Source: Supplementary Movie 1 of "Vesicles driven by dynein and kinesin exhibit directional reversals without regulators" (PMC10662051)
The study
The authors purify microtubule motors, attach them to artificial lipid vesicles and film them on microtubules in a cell-free assay, to test what dynein and a kinesin do alone and together on one cargo.

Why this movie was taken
It is part of the basic check of the purified motors, before any vesicle is added. There are no cells and no kinesin. The sample is DDB-eGFP: human dynein and dynactin purified from HEK293 cells, mixed with a truncated mouse BICD2 (first 594 amino acids), an activator of dynein, tagged with eGFP. Bright spots are eGFP, so they report BICD2 in these complexes; unbound BICD2-eGFP could also give signal. The complexes are in buffer with ATP over a single microtubule fixed to the glass. The microtubule is not shown; its minus end is on the left. Single panel, greyscale, TIRF microscopy. Printed clock 0 to 75 s, about 0.4 s per movie frame (calculated from the clock); playback 6x real time. Scale bar 5 µm.

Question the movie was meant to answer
How do single DDB complexes behave on a microtubule: do they bind, move or stay still, and if they move, in which direction and how far?

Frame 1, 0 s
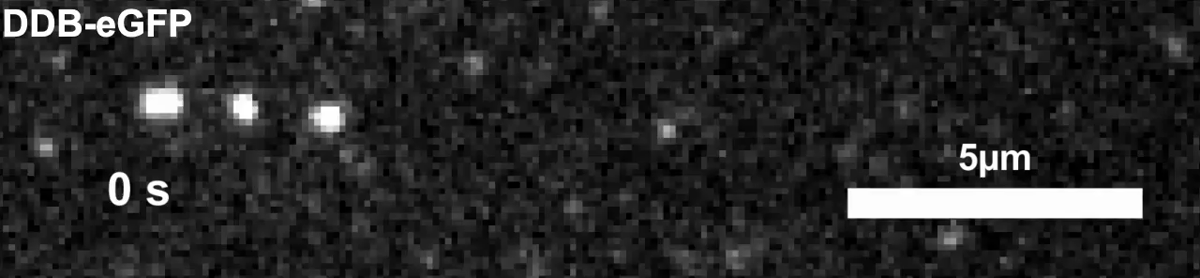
Dynein is a two-headed AAA+ motor that uses ATP hydrolysis to step along microtubules, generally toward the minus end. Mammalian dynein alone is largely autoinhibited and moves poorly. From other work, the BICD2 N-terminal coiled coil clamps dynein's tail against the dynactin filament, aligning the motor domains for long runs; some BICD2 adaptors recruit two dyneins per dynactin. In cells BICD2's C-terminus would bind cargo; this truncation lacks it, so the adaptor is free of that inhibition and carries only eGFP. With no vesicle or opposing kinesin, the assay asks what the assembled motor does alone: directed runs toward the minus end, on the left, diffusion along the lattice, or static binding.

At the start, three strong BICD2-eGFP signals lie roughly in line, about 1.4 µm apart, toward the minus-end side, as expected if DDB complexes are already bound to the unseen microtubule. The one nearest the minus end is stretched along that line, perhaps two complexes too close to resolve or one moving during the exposure. Their brightness could mean several eGFPs per spot, but the display is saturated, so copy number cannot be judged. Weaker scattered spots are probably BICD2-eGFP on the glass or briefly near it. One frame cannot show whether any complex is walking.

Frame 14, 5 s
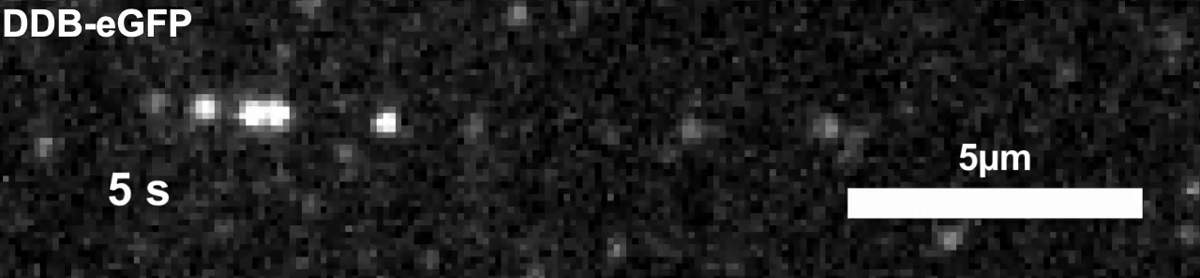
Activated dynein now shows directed walking: a DDB complex appears well toward the plus-end side by 1 s and runs 2.3 µm toward the minus end in 1.2 s, nearly 2 µm/s, then pauses from 2 to 3 s. Travel like this without reversal fits processive, ATP-driven stepping. In the next frame its bright signal is gone, and one of similar strength sits 3 µm nearer the minus end, beside the third complex, where it stays to 5 s. Covering that gap would need over 7 µm/s, so it was not walked: the complex may have let go and rebound, or detached as another landed. A fainter signal moves on from the pause point at about 0.7 µm/s, perhaps a partly bleached complex or a second one.

Not all complexes behave this way. The stretched signal resolves into two, supporting the two-complex reading: one barely moves for over 4 s, while the other drifts about 1 µm toward the plus end and overlaps its neighbour. Another shifts back and forth before moving minus-endward. These reversals suggest diffusion on weakly bound heads, common for human dynein in similar assays (PMC4158905). By 5 s the stationary signal has nearly gone, through detachment, blinking or departure, and the overlapping signals have separated; crowding makes identities uncertain.

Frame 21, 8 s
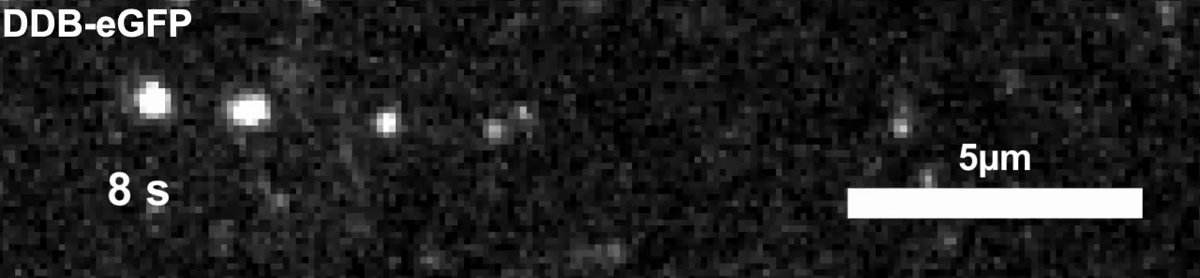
Active and stalled DDB now share the track. Two faint complexes walk one after the other toward the minus end at about 1 µm/s, one covering 1.6 µm between 4.4 and 6.0 s and the next 2.3 µm between 5.2 and 7.6 s, about half the speed of the first run. A faint signal 2-3 µm further on at 8 s may be the leader, though gaps leave that unproven. The faint signal that left the earlier pause point also keeps moving, to within 0.7 µm of the bright stationary complex by 6.4 s, before fading. That complex has not moved since it appeared, so with walkers nearby ATP supply is not limiting. Its nearest bright neighbour on the minus-end side is about 2 µm away, so a visible roadblock is unlikely; a lattice defect, surface contact or weakly stepping heads remain possible.

Near the minus-end side, complexes shuffle back and forth. One leaves the pair and reaches the most minus-ward site over about 2 s, where the BICD2-eGFP signal roughly doubles, while another complex seems to return plus-endward, leaving two bright clusters. Diffusion mixed with stepping would explain this. No signal passes the most minus-ward site, which may be the microtubule end. The signal that nearly vanished there at 5 s recovered within a frame, so blinking fits better than permanent bleaching.

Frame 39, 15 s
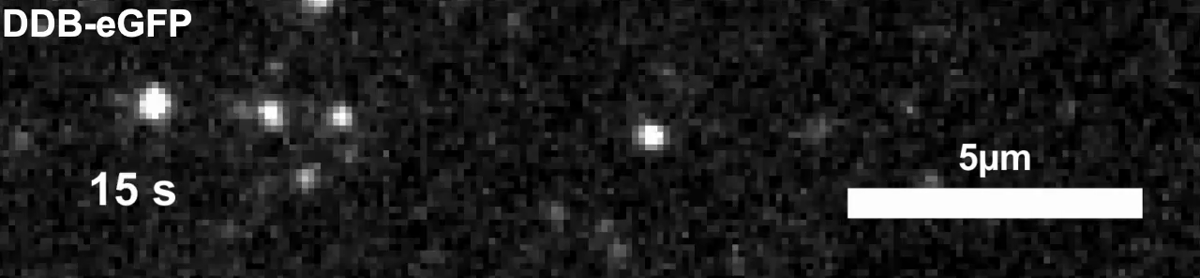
A stalled DDB complex restarts, so its arrest was a reversible state rather than a dead motor or permanent attachment to the glass. After nearly 8 s in place, it shifts about 0.15 µm minus-endward by 12 s, then about 0.6 µm more by 13 s, and stops again. Dynein slipping in and out of a weakly stepping state, or a local obstacle, could cause this.

In the minus-end cluster, the merged signal splits by about 8.5 s. One complex then shuttles for over 4 s between roughly 0.4 and 1.2 µm from its plus-ward neighbour. With no plus-end motor present, these returns favour diffusion on weakly bound heads. By 13 s it is no longer separate, having joined either its neighbour or the most minus-ward signal, which otherwise holds still.

A bright complex, probably newly landed, appears on the plus-end side just before 14 s and covers 1.3 µm minus-endward by 15 s at a steady 0.8 µm/s, slower than the first run though no pause interrupts it. A fainter complex follows more slowly, 2-3 µm behind. Around 10-11 s a faint signal also seems to shift about 1.3 µm plus-endward over two frames, but three faint sightings cannot separate diffusion from unrelated landings.

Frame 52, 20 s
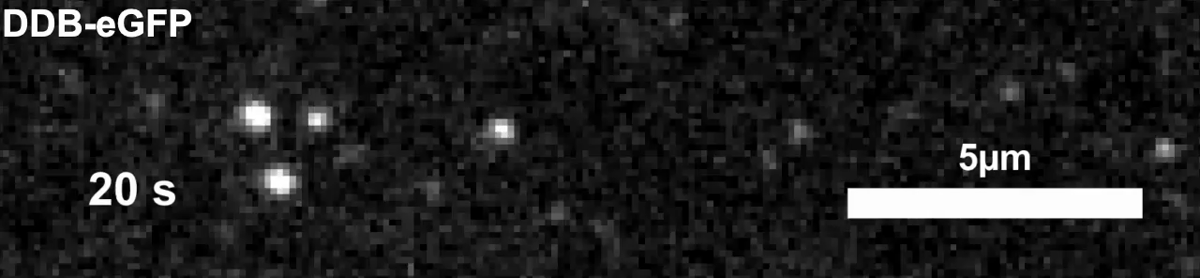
The newly landed DDB complex keeps walking toward the minus end, covering about 2.5 µm in roughly 5 s with no clear reversal. It begins near 0.8 µm/s, almost stalls around 18-19 s, then speeds up again, averaging about 0.5 µm/s. Dynein probably alternates between coordinated stepping and weakly stepping states. Its nearest bright neighbour is still about 3 µm ahead, so a visible roadblock is unlikely. The fainter complex behind it moves at about 0.4 µm/s until 17 s and then becomes hard to follow.

The paired complexes ahead creep minus-endward, the trailing one shifting about 0.4 µm between 17 and 18 s. The most minus-ward signal stays in place but fades in stages from 19 s until barely visible, suggesting sequential bleaching or complexes leaving. The leading pair member briefly broadens as this happens, so a plus-endward return is possible but unproven. A bright signal appears about 1 µm off the track in the last frame; whether it sits on glass or on another filament cannot be told yet.

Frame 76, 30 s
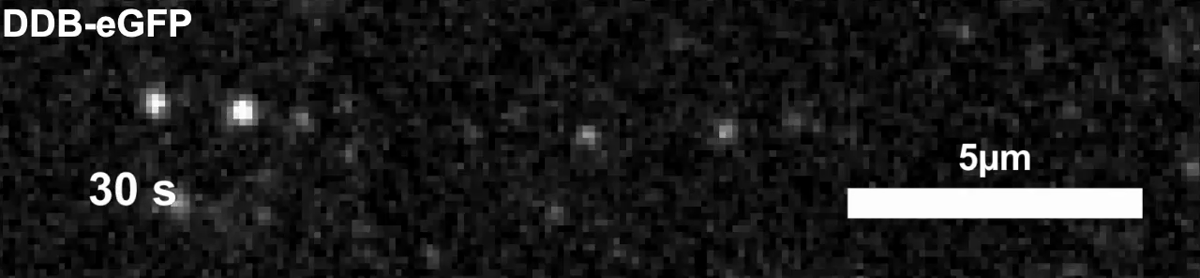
The DDB complex I have been following finishes its run, walking about 3.3 µm further until it meets the trailing member of the minus-end pair. It covers roughly 1.6 µm by 24 s, including a pause near 23 s, then about 1.7 µm in the next 1.2 s. This late speeding-up supports switching between stepping states, and the occupied track ahead is now a plausible roadblock.

Two fainter complexes start toward the plus end. One walks nearly 6 µm minus-endward from 24 to 30 s at a steady 1 µm/s without reversal, the longest unbroken run so far, while another, 3-4 µm behind it by then, advances only about 1 µm from 26 s. Speed therefore differs between complexes on the same track and ATP supply.

After the merger, the leading pair signal dims, a weak signal moves off its minus-end side at 27 s, and the most minus-ward site re-brightens by 28-30 s. A complex probably moved forward into that site, though a new landing is possible. Again nothing passes it, as expected if dynein collects at the microtubule's minus end. The off-track signal slides back and forth by about 1 µm along one straight oblique line before dimming, which suggests a second, unseen microtubule.

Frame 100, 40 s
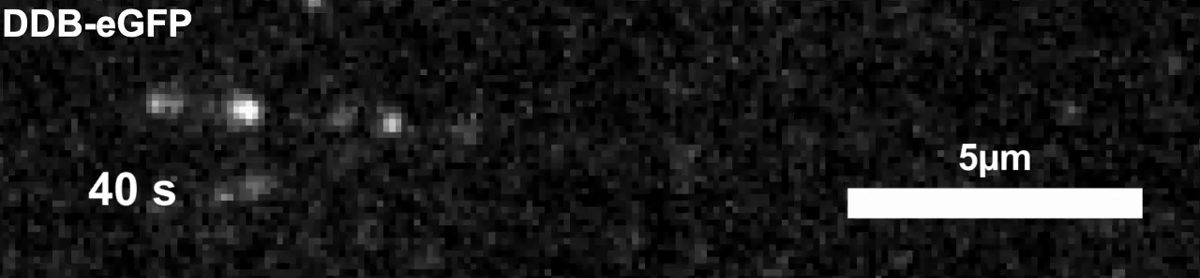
DDB complexes catch up with one another in a slow region about 3 µm behind the bright stationary complex. The faint complex that walked in at 1 µm/s drops sharply to about 0.15 µm/s as it enters, creeping only 1 µm from 30 to 37 s. A second complex approaches from the plus-end side, covering over 5 µm in stop-and-go fashion: slow stretches at 30-32 and 33-35 s, then a final 3 µm at about 1.2 µm/s. It brightens near 37 s, perhaps as another complex lands on it, and merges with the creeping one by 38 s; the single signal left behind keeps creeping minus-endward. A third complex runs 2.5 µm at 1.1 µm/s from 33 to 36 s and is then lost. Repeated slowing here fits a lattice obstacle or, for the follower, crowding.

The bright complex ahead barely moves for 10 s, although the track on its minus-end side looks mostly free, so a visible roadblock does not explain its stall. The most minus-ward signal dims, recovers at 35 s, nearly vanishes between 36 and 38 s and weakly returns, suggesting blinking or exchange. Occupancy there is thus not permanent, and the most persistent complex sits about 1.5 µm short of that site.

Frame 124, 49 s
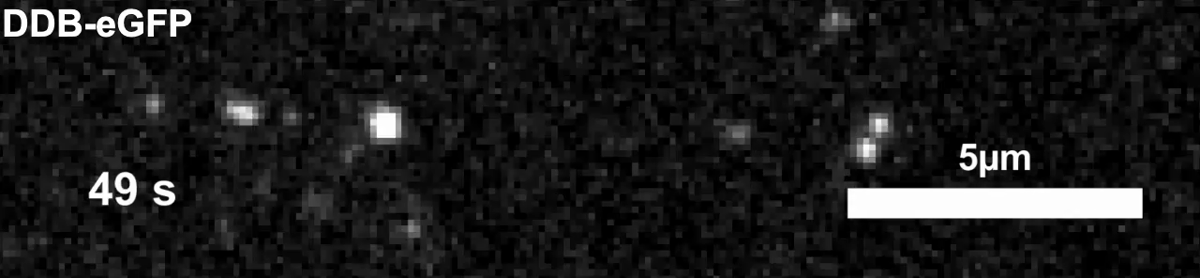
A bright new landing moves both ways along the track. The complex creeping in the slow region shifts about 0.4 µm minus-endward by 41 s and then dims sharply; a very faint signal seems to continue about 1 µm further by 43 s, so it may have partly bleached rather than detached. At 47.7 s a much brighter BICD2-eGFP signal appears at nearly the same place. No comparable signal lay upstream, so it most likely landed from solution, perhaps as a cluster of complexes, though saturation prevents counting. It moves 1.1 µm minus-endward in 0.8 s, is back where it landed one frame later, then shifts 0.24 µm minus-endward by 49 s. That return, faster than 2.5 µm/s with no plus-end motor, fits a diffusive slip or brief release and rebinding.

The long-stalled complex is not locked: its signal appears about 0.7 µm closer to the minus end at 46 s, leaving weak signal behind, then returns plus-endward by 48-49 s, where it looks stretched. Diffusion on weakly bound heads fits, though exchange with a second complex is possible. The most minus-ward signal stays put.

Toward the plus end, two signals are present by 46 s. One, in line with the track, moves minus-endward about 0.5 µm in 3 s, far slower than the walkers; its neighbour, about 0.35 µm off that line, stays fixed and is probably glass-bound.

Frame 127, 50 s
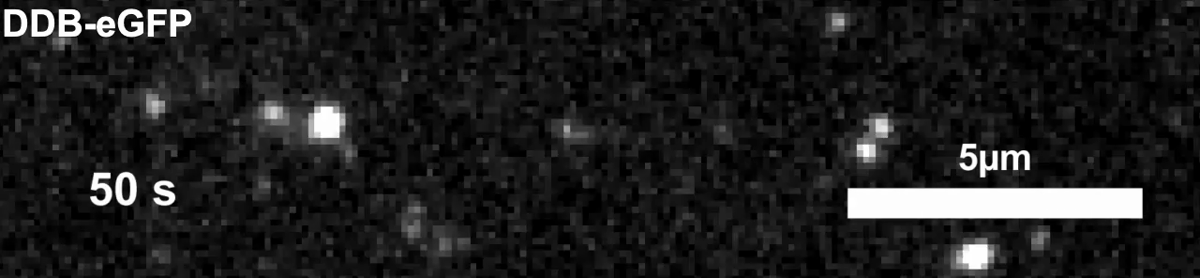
The brightest DDB complex, probably a cluster, sets off again on directed walking after its slip back. It covers about 1 µm toward the minus end in roughly 1.2 s, first about 0.2 µm per frame and then about 0.4 µm. That reaches nearly 1 µm/s, matching most other runs so far and about half the speed of the first, short one. It crosses the slow region without losing its strong BICD2-eGFP signal, so any obstacle there is passable; a change from weakly bound to coordinated stepping fits equally well.

Ahead of it, the long-stalled complex moves the opposite way, about 0.5 µm plus-endward over three successive steps, narrowing the gap from 2.4 to 0.9 µm. They are not touching, so collision does not explain this, and diffusion on weakly bound heads remains the best reading.

Toward the plus end, one weak complex dims while creeping slowly minus-endward. Another appears 3 µm minus-endward of it within one frame, too far for walking, so it is probably a new landing; it then dims. The in-line complex beside the glass-bound signal has stopped, and the most minus-ward signal holds.

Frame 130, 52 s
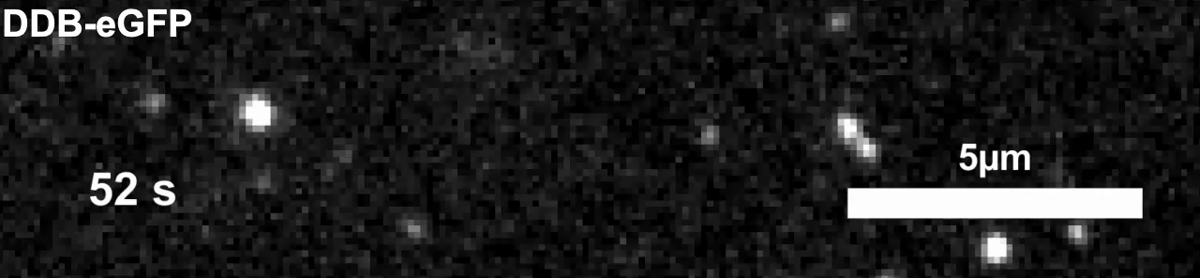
The cluster keeps walking, covering another 1.2 µm or so toward the minus end in 1.2 s, a steady 1 µm/s. It meets the long-stalled complex without pausing: their signals run together around 51 s, and by 52 s one compact signal lies about 0.25 µm beyond where the stalled complex last sat. Dynein therefore gets past an occupied site here, perhaps by sidestepping to another protofilament or carrying the complex along, unless the stalled complex detached. This weakens my general roadblock explanation.

Toward the plus end, the halted in-line complex restarts, moving 0.6 µm minus-endward in about 0.8 s while its neighbour stays fixed. That contrast supports a motor passing a glass-bound signal. The weak new landing has gone, probably detached, while a weak signal upstream creeps minus-endward. Well off the track, a weak signal travels over 1 µm in 0.8 s along an oblique line, possibly on a second, unseen microtubule.

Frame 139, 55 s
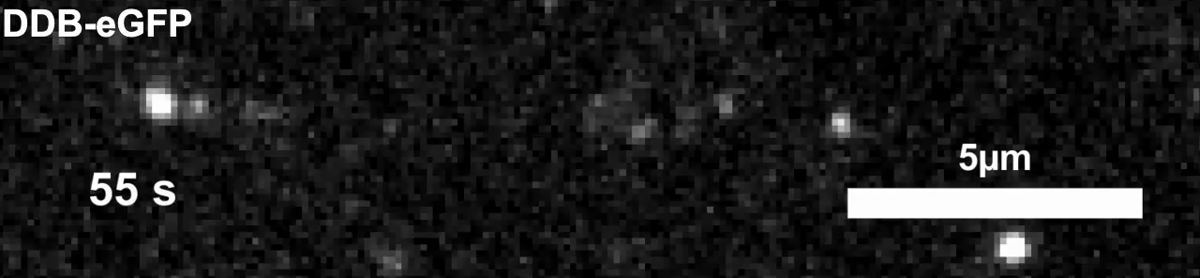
The cluster of DDB finishes its run at the most minus-ward site. It covers about 1.7 µm in 1.6-2 s, still near 1 µm/s, merges with the weak BICD2-eGFP signal there by 54 s and then stays within about 0.15 µm. This abrupt stop in the brightest walker fits dynein waiting at the microtubule's minus end, where such complexes accumulate in other assays (PMC6056235), though an obstacle would look the same. Another signal, 1.6-2 µm further on, appears from about 52.5 s, before the cluster arrives, so the cluster did not supply it. It jitters over about 0.4 µm, lies about 0.3 µm to one side of the track's straight continuation and is gone by 55 s, so it is more likely on glass than on this microtubule.

Weak, often streaked signal remains along the track behind the cluster and shifts both ways, sometimes within 0.7 µm of it. The long-stalled complex was therefore probably passed and left diffusing, rather than carried along, though shedding from the cluster is possible.

Toward the plus end, the in-line complex stalls again after about 0.3 µm, then slips back about 0.2 µm. Its fixed neighbour vanishes by 55 s, through bleaching or release.

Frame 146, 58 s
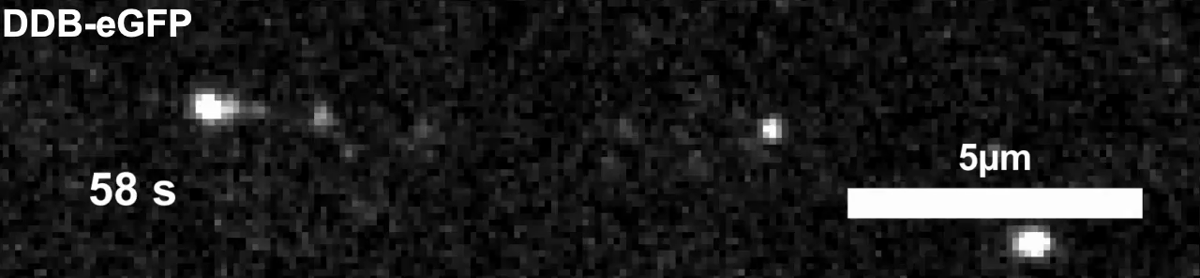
The strongest walker now slips backward: the BICD2-eGFP cluster leaves the most minus-ward site and ends about 0.85 µm toward the plus end. It backs off roughly 0.5 µm by 56 s, where it blends with the weak complex behind it, returns about 0.3 µm minus-endward by 57 s, then backs off again. With no plus-end motor present, this reversing path fits diffusion on weakly bound dynein heads, although the brief merger leaves some room for exchange. Reaching this site, whether microtubule end or obstacle, therefore does not lock dynein in place. A weak signal remains there at 56 s, suggesting that the earlier occupant was left behind.

Toward the plus end, the stalled in-line complex restarts and moves about 1.2 µm minus-endward, mostly between 56 and 57 s, peaking near 1 µm/s before nearly stopping again. Stop-and-go switching thus recurs in a complex with no bright neighbour ahead. Weak signals in the middle of the track mostly fade, through detachment or bleaching.

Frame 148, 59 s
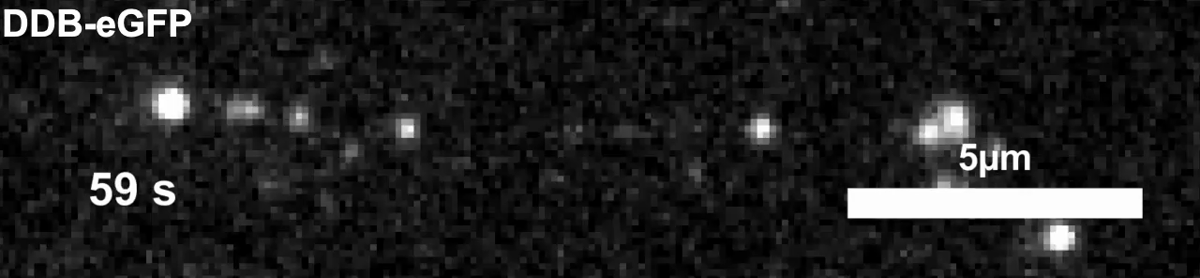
The DDB cluster reverses again and heads minus-endward, so its backward slip was not the end of its directed motion. It covers about 0.2 µm and then nearly 0.5 µm in successive frames, approaching 1 µm/s, and ends within about 0.25 µm of the most minus-ward site. A weaker, stretched BICD2-eGFP signal, perhaps two complexes, separates clearly behind it and shifts only slightly, leaving a gap of about 1.2 µm. Their split supports independently moving complexes, and the jump to near walking speed fits dynein regaining coordinated stepping, although two steps cannot exclude diffusion. The next complex also moves about 0.35 µm minus-endward, while the in-line complex only creeps.

New signals reach the track. One appears mid-track, and two bright signals about 0.45 µm apart appear together toward the plus end. With no comparable signal nearby just before, these probably came from solution, but a single frame cannot show whether they have bound. Well off the track, a bright signal slides about 0.5 µm and then holds. It has been moving back and forth along one straight oblique line since 50 s, so it is probably on a second, unseen microtubule.

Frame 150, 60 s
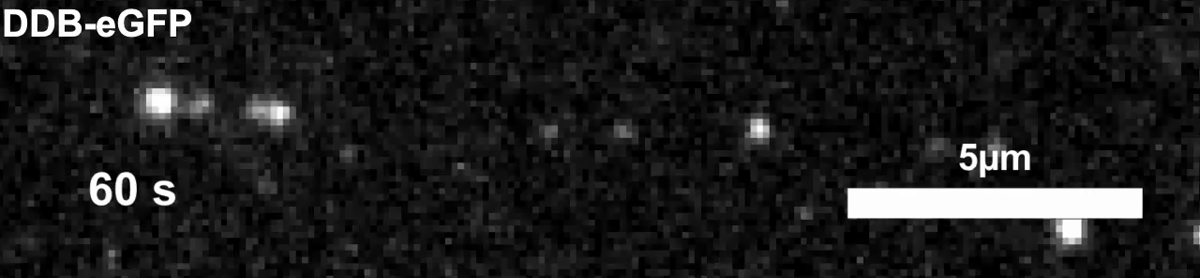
The DDB cluster stalls again at the most minus-ward site, moving only about 0.2 µm before stopping. Returning to nearly the same place after slipping back supports a favoured stopping point there, either the microtubule end or an obstacle. The weaker BICD2-eGFP signal behind it resolves into two complexes. The front one advances about 0.7 µm, slowing from roughly 0.5 to 0.2 µm per frame, and closes to within 0.7 µm of the cluster, while the other stays behind. The next complex moves about 0.3 µm minus-endward and then stops beside that one.

The bright pair toward the plus end and the mid-track complex all vanish within one frame. Detachment after brief, non-productive contact is likelier than simultaneous bleaching, and the mid-track complex would have needed over 2.5 µm/s to reach the minus-end group. Contact with the lattice thus often fails to start a run. The in-line complex stays stalled. Of two weak signals ahead of it, one shifts about 0.4 µm minus-endward in 0.8 s, probably a slow walker, while the other stays put.

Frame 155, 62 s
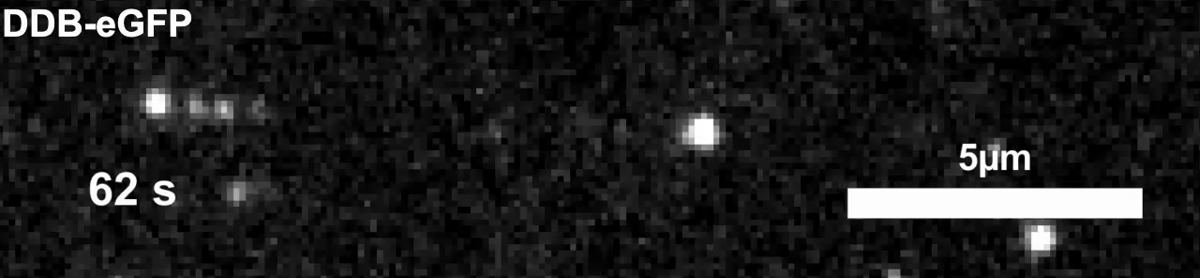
A bright DDB complex, possibly a cluster, probably lands from solution almost on top of the stalled in-line complex: BICD2-eGFP there brightens sharply within one frame, with nothing comparable upstream just before. It then steps about 0.45 µm minus-endward, leaving a weaker signal behind that is probably the in-line complex. It pauses for a frame, then moves another 0.35 µm. This stop-and-go motion occurs with no bright neighbour close ahead. The weaker complex vanishes as a separate signal by 62 s, either detaching or merging with the bright one.

At the minus-end side, the cluster stays stalled while the weak complex behind it shifts about 0.2 µm forward, then back, consistent with loose binding. The next two merge and separate again by 62 s, one about 0.4 µm minus-endward and the other slightly plus-endward, although dim signals leave exchange possible. Mid-track, one faint complex walks about 0.9 µm minus-endward in 2 s, near 0.5 µm/s and without reversal, while its neighbour disappears in place. Slow but directed motion is thus a third behaviour, besides fast runs and stalls.

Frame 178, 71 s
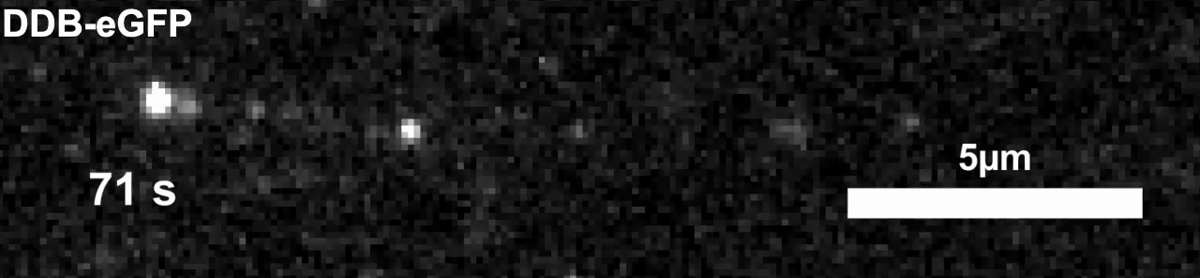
The bright DDB cluster near mid-track does not continue its run as one bright unit. It is gone one frame after 62 s, and by 63 s only weak BICD2-eGFP signals lie on its minus-end side. Detachment, with or without splitting, is likely. The faint complex already walking further ahead keeps going, covering about 3.2 µm from 62 to 71 s at roughly 0.4 µm/s without clear reversal, while another behind it creeps at only 0.1 µm/s. At 70 s a bright complex appears, with nothing comparable just upstream, so it probably landed; it sets off at once and walks 1.2 µm by 71 s, 1 µm/s. Fast, slow and near-stalled complexes thus share one lattice and one ATP supply, so the difference probably lies in the complexes or their stepping state.

At the minus-end side, the cluster holds its position for 9 s and nothing passes it, supporting a favoured stopping site. Signal there swells at 63 s as the two nearest followers disappear, probably by overlapping it. One is distinct again by 65 s; the other may have joined or detached. The reappearing complex ends about 0.5 µm behind, while another holds still 1.7 µm behind, so dynein stalls without close contact.

The bright off-track signal slides both ways along its oblique line until it vanishes soon after 69 s.

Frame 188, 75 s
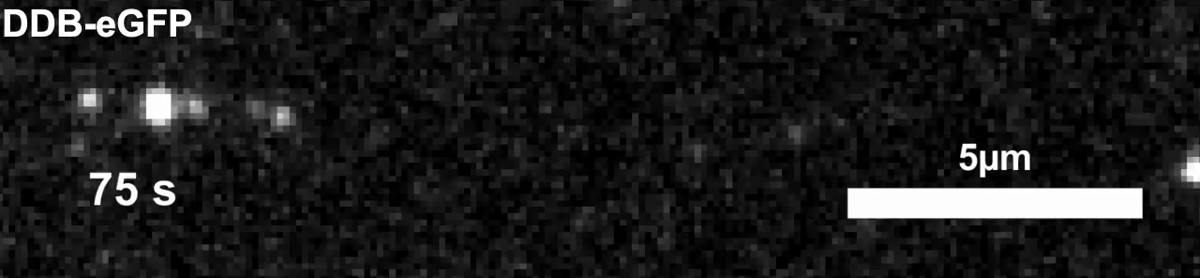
The bright DDB complex that landed near 70 s keeps walking: it covers another 2.1 µm toward the minus end in 1.6 s, about 1.3 µm/s, without a visible reversal, making its whole run 3.3 µm. From 73 s it stalls, creeping only about 0.15 µm, about 0.5 µm short of the weak stationary complex, and dims somewhat. Crowding could contribute, but the visible gap leaves a switch to a weakly stepping state equally plausible. A fainter complex toward the plus end also walks about 1.7 µm minus-endward in the last 1.6 s, 1.1 µm/s, while another holds still and vanishes.

The bright cluster keeps its place as its nearest follower jiggles by about 0.2 µm. A new BICD2-eGFP signal appears roughly in line with the track by 73 s, about 1.2 µm beyond the cluster, and persists. Signal at the cluster swells for one frame just before, so a complex may have passed or left it, but the new signal then stays fixed to within 0.03 µm, as expected for one stuck to glass. No complex is seen walking beyond the cluster's site, so a microtubule end there remains plausible, as does an obstacle.

